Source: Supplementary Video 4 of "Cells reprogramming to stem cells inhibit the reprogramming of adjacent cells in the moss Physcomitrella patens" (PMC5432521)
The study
The authors kill cells in pieces of gametophore leaf with a UV laser, leaving one, two or three living cells, and film what the survivors do. Differentiated leaf cells of this moss can be reprogrammed into chloronema apical stem cells, for which tip growth and cell division are the signs used. The authors ask whether neighbouring cells affect each other in this process.

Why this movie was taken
It is an ablation test on a pair of adjacent living cells, aligned parallel to the leaf's proximal-distal axis and surrounded by killed cells. The left cell of the pair was itself ablated 48 h after isolation. Single bright-field view, no fluorescent marker; wild type is presumed, as no marker line is named for this movie. The clock at upper left gives hours after isolation, 0 to 96 h; 289 frames, so about 20 min apart. Scale bar 20 µm.

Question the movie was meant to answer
What does each cell of the pair do over time, and how does the remaining cell behave before and after its neighbour is ablated?

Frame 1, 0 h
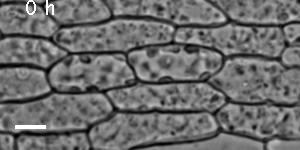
The gametophore leaf blade of this moss is a sheet one cell thick, so each cell is walled in by its neighbours and normally stays non-dividing, photosynthesising with chloroplasts held in a thin cytoplasmic layer around a large central vacuole. Wounding or isolation can release such a cell from this fate. In other work on *Physcomitrella*, cut leaf cells re-enter the cell cycle and become chloronema apical stem cells, which grow at the tip and divide.

Here two cells sharing a slanted end wall appear to be the survivors. Their chloroplasts are large, discrete and lens-shaped, many lying flat against the side walls, which suggests that an intact vacuole and turgor still press the cytoplasm outward. The surrounding cells hold only scattered, grainy remnants, as expected after laser killing, yet their walls still stand and frame the pair.

Neither survivor has bulged or laid down a new cross wall, so at 0 h both still look like differentiated leaf cells. The pair has lost living contact with the rest of the leaf but keeps one living neighbour each, probably linked by plasmodesmata through the shared wall. Killing the left cell at 48 h will test whether that neighbour restrains the right cell's reprogramming.

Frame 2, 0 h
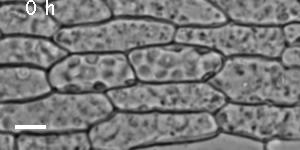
Both survivors are rearranging their chloroplasts, which shows that their cytoplasm and cytoskeleton still work after the surrounding cells were killed. Within the same clock hour, chloroplasts that the right cell held edge-on against its side walls have left parts of those walls, most clearly the lower one. More now lie as round discs facing the viewer, spread along the leaf-surface wall. The left cell changes the same way but less completely, keeping several chloroplasts at its lower wall. A small focus shift may sharpen the discs, but it would not empty the side wall.

This resembles the accumulation response to weak light. In other work on this moss, phototropins and other photoreceptors direct such movement along actin and microtubules. A change in light when filming began is the probable trigger, though recovery from the laser treatment is possible.

The debris in the killed neighbours barely shifts, supporting the choice of survivors. Neither survivor has bulged or divided, so this is physiological adjustment rather than evidence of reprogramming.

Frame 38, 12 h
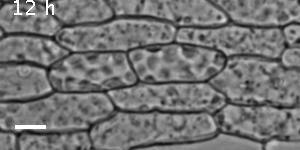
Both survivors stay alive and active but show no outward step toward stem-cell fate in the first 12 h. Their chloroplasts change places from one two-hour sample to the next, while remnants in the killed neighbours mostly hold their pattern, so living cytoplasm is doing the moving, probably along actin and microtubules.

The right cell repeatedly returns some chloroplasts to its upper wall and far end, and the left cell does so along its lower wall. This weakens my earlier reading of a simple accumulation response to weak light; continual redistribution fits better. The left cell's chloroplasts look more crowded and some more elongated by 12 h, but tilt and overlap could explain this, so I would not call it chloroplast division.

Neither cell has bulged or laid down a new wall. In other work, cut *Physcomitrella* leaf cells change gene expression well before tip growth, so reprogramming may already be under way, invisible in bright field. No difference in fate between the two cells is visible yet.

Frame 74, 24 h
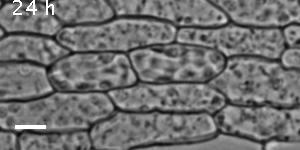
Both survivors are reorganising their interiors while keeping the outer form of differentiated leaf cells. The left cell changes first: from about 14 h many of its chloroplasts look narrow or edge-on and keep changing places. The right cell holds a more regular layer of broad discs until about 18 h, then by 24 h has uneven clusters with clearer gaps.

In the left cell, bright, chloroplast-poor gaps come and go near the shared wall between 22 and 24 h, and chloroplasts re-form around them within an hour. They may be cytoplasm or strands crossing the vacuole, but bright field cannot separate these from refraction at chloroplast edges; their short life argues against a new wall. Chloroplasts probably also tilt and leave the focal plane, so their narrow shapes do not show division.

Neither cell has bulged or formed a new wall. In cut *Physcomitrella* leaves, cell-cycle re-entry precedes visible division and tip growth, so preparation could be under way. The left cell's earlier rearrangement does not yet show a different fate.

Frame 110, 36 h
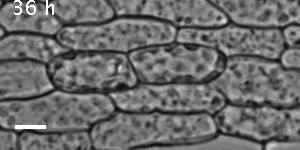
The left cell is now reorganising more deeply than its neighbour, the first marked divergence within the pair. From about 28 to 32 h it gathers chloroplasts against its lower wall, and by 34 h dark material lines both side walls. Sharp, refractile structures also appear near both ends at 34 h, with an upright feature near the shared wall persisting at 36 h. Unlike the passing pale gaps seen earlier, these stay near the same two places. They probably reflect cytoplasm and vacuole being remodelled, perhaps for division or outgrowth. A bulge toward the viewer could produce similar contrast, while stress is also possible. I cannot identify a completed cross wall or a growing tip.

The right cell also lines its side walls and far end with chloroplasts, but keeps an orderly layer of discs across its face. This fits reprogramming advancing first in the left cell, but does not show that it restrains the right.

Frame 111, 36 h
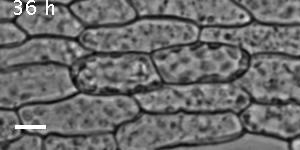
The pair did not visibly advance within this clock hour. The whole leaf piece moved sideways in the view, survivors, dead cells and walls together, so this is displacement of the sample and not growth. Both survivors keep their outlines and their slanted shared wall, with no bulge or new cross wall.

The left cell's bright upright feature near the shared wall travelled with the cell and stayed in about the same place inside it. That makes it a real intracellular structure or a refraction produced by one, such as a cytoplasmic strand or vacuole boundary, though whether it prepares for division remains a guess. Chloroplasts along this cell's lower wall are spaced slightly differently, consistent with continued movement in living cytoplasm.

The right cell holds nearly the same layer of discs and the same lining at its far end. The internal difference between the two cells therefore persists, with the left cell still intact before its planned ablation at 48 h.

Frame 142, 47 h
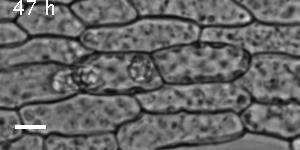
The left cell has started to grow out, the first visible sign of chloronema stem-cell fate in the pair. By 38 h refractile, chloroplast-filled clusters occupy both its ends. Between 40 and 41 h the end away from its partner pushes past the old end wall, already by about 8 µm at 41 h, and the outgrowth then lengthens at about 1.3 µm per hour to roughly 15 µm by 47 h. That directional advance fits early tip growth, with turgor stretching a locally loosened wall while vesicles deliver new wall at the tip. Its sudden appearance suggests that part of it was first hidden over or under the cell. It lies over or inside the dead neighbour; this view cannot say which.

The upright feature near the shared wall has become a rounded, dark-rimmed structure about 14 µm across, close to the outgrowth's own width. I now favour a second outgrowth, seen end-on, over the cytoplasmic strand or vacuole boundary I suggested earlier. No cross wall is clear, so division is unproven.

The right cell keeps its outline and layer of discs. With both cells isolated together, its lag is consistent with restraint by its advancing partner, though chance or position could also explain it.

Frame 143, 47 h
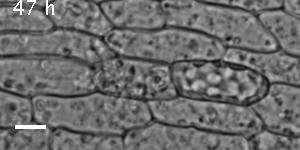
The left cell has been killed, so the right cell is now the only living member of the pair. The clock still reads 47 h, which matches the planned 48 h ablation. The left cell's ordered chloroplasts and dark side-wall lining have given way to grainy, scattered remnants like those in its dead neighbours. Its protrusion has lost its refractile contents, and only a small ring remains near the shared wall. This abrupt collapse fits laser rupture of membranes and loss of turgor, ending outgrowth before any division was seen.

The right cell survived, keeping its outline, distinct chloroplasts and some lining its side walls. Its discs turning from dark to pale is probably a focus change, since the piece was also shifted and rotated. The killing should cut off any pressure or plasmodesmal signals from its partner. It shows no bulge or cross wall yet, so its later behaviour will test the suggested restraint.

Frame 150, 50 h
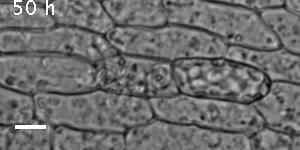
The right cell has come through the first hours alone alive and active, but it shows no outward step toward stem-cell fate yet. Its chloroplasts keep changing places and tilt. Several sit edge-on along the upper side wall throughout, more appear against the lower wall from about 49 h, and the layer of discs across its face becomes less regular by 50 h. This is probably continued cytoskeletal transport, perhaps with some response to its partner's death, though it had moved chloroplasts this way before the ablation. Overlap and slight defocus could also blur the discs, so they are not evidence of chloroplast division.

The left cell's remnants and small ring hold their places over the same period, confirming that it is dead and its outgrowth has stopped. The right cell keeps its outline, with no bulge or cross wall. Three hours is too short to test release from restraint: the left cell needed about 40 h after isolation to grow out visibly.

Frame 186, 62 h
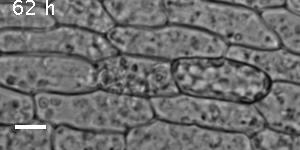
The right cell is still living as a differentiated leaf cell, 14 h after losing its partner, with no bulge, tip or new cross wall and an unchanged outline. Its chloroplasts are being moved throughout. They line the lower wall heavily at 52 h, form a more even layer of discs across the face by 54 to 58 h, then by 60 to 62 h become less distinct in the half away from the dead partner, while others stay edge-on along the upper wall and far end. The dead cells' debris stays sharp and in place, so this late blurring is probably not whole-field defocus. Tilting, overlap or cytoplasm gathering there could explain it; I cannot identify a nucleus or division.

The ablation has therefore not produced rapid outgrowth. That does not rule out release from restraint, because cell-cycle re-entry and wall loosening would take hours and start unseen. The left cell's remnants stay inert, so any later growth must come from the right cell alone.

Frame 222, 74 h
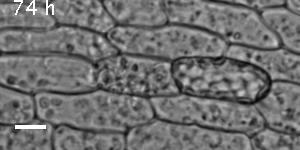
The right cell is reorganising its interior more strongly, about a day after losing its partner, but it remains undivided and has not started to grow out. The poorly resolved half away from the dead partner regains broad chloroplast discs by 66 to 70 h, so the blurring at 62 h was a passing rearrangement, not a lasting gathering of cytoplasm. From 72 to 74 h the discs look more crowded and uneven, some appearing narrow or elongated, while chloroplasts line both side walls and the far lower corner more heavily.

The left cell lined its side walls similarly a few hours before it bulged, so the right cell may be entering the same preparatory phase; this is a guess, since it has lined its walls before without growing. Tilt and overlap could explain the narrow shapes, so chloroplast division is not shown. One chloroplast-like body stays at the upper wall throughout, suggesting that not all are equally mobile. The dead partner stays inert.

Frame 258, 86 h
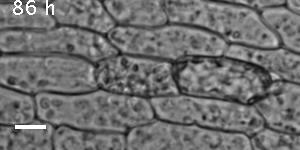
The right cell has begun to grow out, the first visible sign that it too is taking chloronema stem-cell fate, about 35 h after its partner was killed. Preparation comes first: from 80 h its disc layer loses order, refractile material gathers just inside its far end at about 81 to 83 h, and by 82 h edge-on chloroplasts line both side walls and the shared wall, much as in the left cell before it bulged. Between 82 and 83 h a faint rounded outline moves past the far end wall, over or inside the dead neighbour. By 84 h a refractile spot marks its edge, and by 86 h the protrusion has grainy contents and reaches about 8 µm. Local wall loosening under turgor probably drives this, with chloroplasts redeployed as the lower-wall lining thins.

The delay is somewhat shorter than the left cell's roughly 40 h, as if reprogramming restarted or resumed once restraint ended, though simple lateness is possible without an unablated pair. No cross wall is visible. The upper-wall body I called immobile loses its fixed position by 86 h.

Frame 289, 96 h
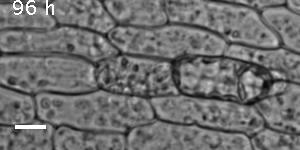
The right cell has divided, so it now shows both signs of reprogramming into a chloronema stem cell: outgrowth, then a new cross wall. At about 87 h a thin partition spans the cell where none was clear at 86 h. By 88 h edge-on chloroplasts line it, and it holds its place to 96 h, unlike the passing strands seen earlier. Mitosis itself is not resolved, but a phragmoplast probably built this wall, as in other plant cells.

The division is unequal. The smaller daughter, about a third of the cell's length, keeps the protrusion and probably becomes the apical stem cell, while the larger one stays beside the dead partner. The protrusion is about 10 µm long by 88 h, then gains only 1 to 2 µm by 96 h. Its advance therefore nearly stalls once the wall is in place, so sustained tip growth is not yet shown.

The survivor thus completed, some 40 h after the ablation, the change its partner had begun first. This supports release from a neighbour's restraint, although a single pair cannot exclude a naturally slower cell.

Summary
A moss leaf cell is differentiated but not locked. Cut off from living tissue, it can become a chloronema apical stem cell, with turgor driving outgrowth where the wall loosens and division setting off a new tip cell. Two neighbours survived isolation. For about a day, both kept their outlines while redistributing chloroplasts. The left cell reorganised first (28–36 h). It pushed an outgrowth past its free end at 40–41 h, reaching roughly 15 µm by 47 h, and a ringed structure formed near the shared wall; no cross wall was clear. At about 48 h, the laser killed it, its contents collapsed and growth stopped. The right cell, which had no outgrowth, stayed undivided for another day and a half, still moving chloroplasts. From 80–82 h it rearranged more strongly, from 82–83 h it grew out at its free end, and at about 87 h a cross wall divided it unequally. The outgrowth reached about 10 µm by 88 h and then lengthened little; wall and outgrowth persisted to 96 h.

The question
The left cell began reprogramming while both lived, shown by its outgrowth from 40–41 h, though division was not established in this view. The right cell showed neither sign at 47 h or 62 h, but after its neighbour's death it grew out (82–83 h) and divided (about 87 h). The movie clearly answers what each cell did. It only partly answers whether one restrained the other: the sequence fits inhibition by the advancing neighbour and release by its death, but a naturally slower cell, or stimulation by the second wounding, would look the same. Companion movies support restraint: in three pairs left intact, one cell grew out while its partner showed no outgrowth by the end (47, 47 and 72 h), and a single isolated cell grew out at about 47 h. Those movies stop before 82 h, however, so they do not exclude a late partner. Intact pairs followed to 96 h and repeated ablations of either partner are needed.

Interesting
1. Both cells grew out at the end away from their partner, the right cell even after its partner died. Because they grew in opposite directions in the same piece of leaf, the leaf axis alone cannot have set the direction. The shared wall, or memory of a living neighbour, could set polarity. The first outgrowths in the three intact companion pairs also left the free end, but the sample is small. Varying the neighbour's position and the ablation time, with an actin or ROP GTPase reporter, would test this.

2. The right cell's outgrowth appeared about 35 h after it became solitary, near the left cell's 40–41 h after isolation, and much later after isolation than the first outgrowths in the companion movies (about 34–47 h). Its programme may have been held near the start and then restarted. This is tentative. Ablating partners at different times while imaging a cyclin or S-phase reporter would show whether the delay follows ablation or original isolation.

3. The left cell's ringed structure near the shared wall, about as wide as its outgrowth, may be a second outgrowth, implying that one cell can start two sites. A companion pair with labelled nuclei shows that this is possible: one leaf cell divided and grew out at its free end, then divided again and sent out a second branch near the shared wall. I am still unsure here, as a vacuole or cytoplasmic cluster would look similar. Confocal stacks with membrane, wall and nuclear markers, leaving the cell alive, would decide.

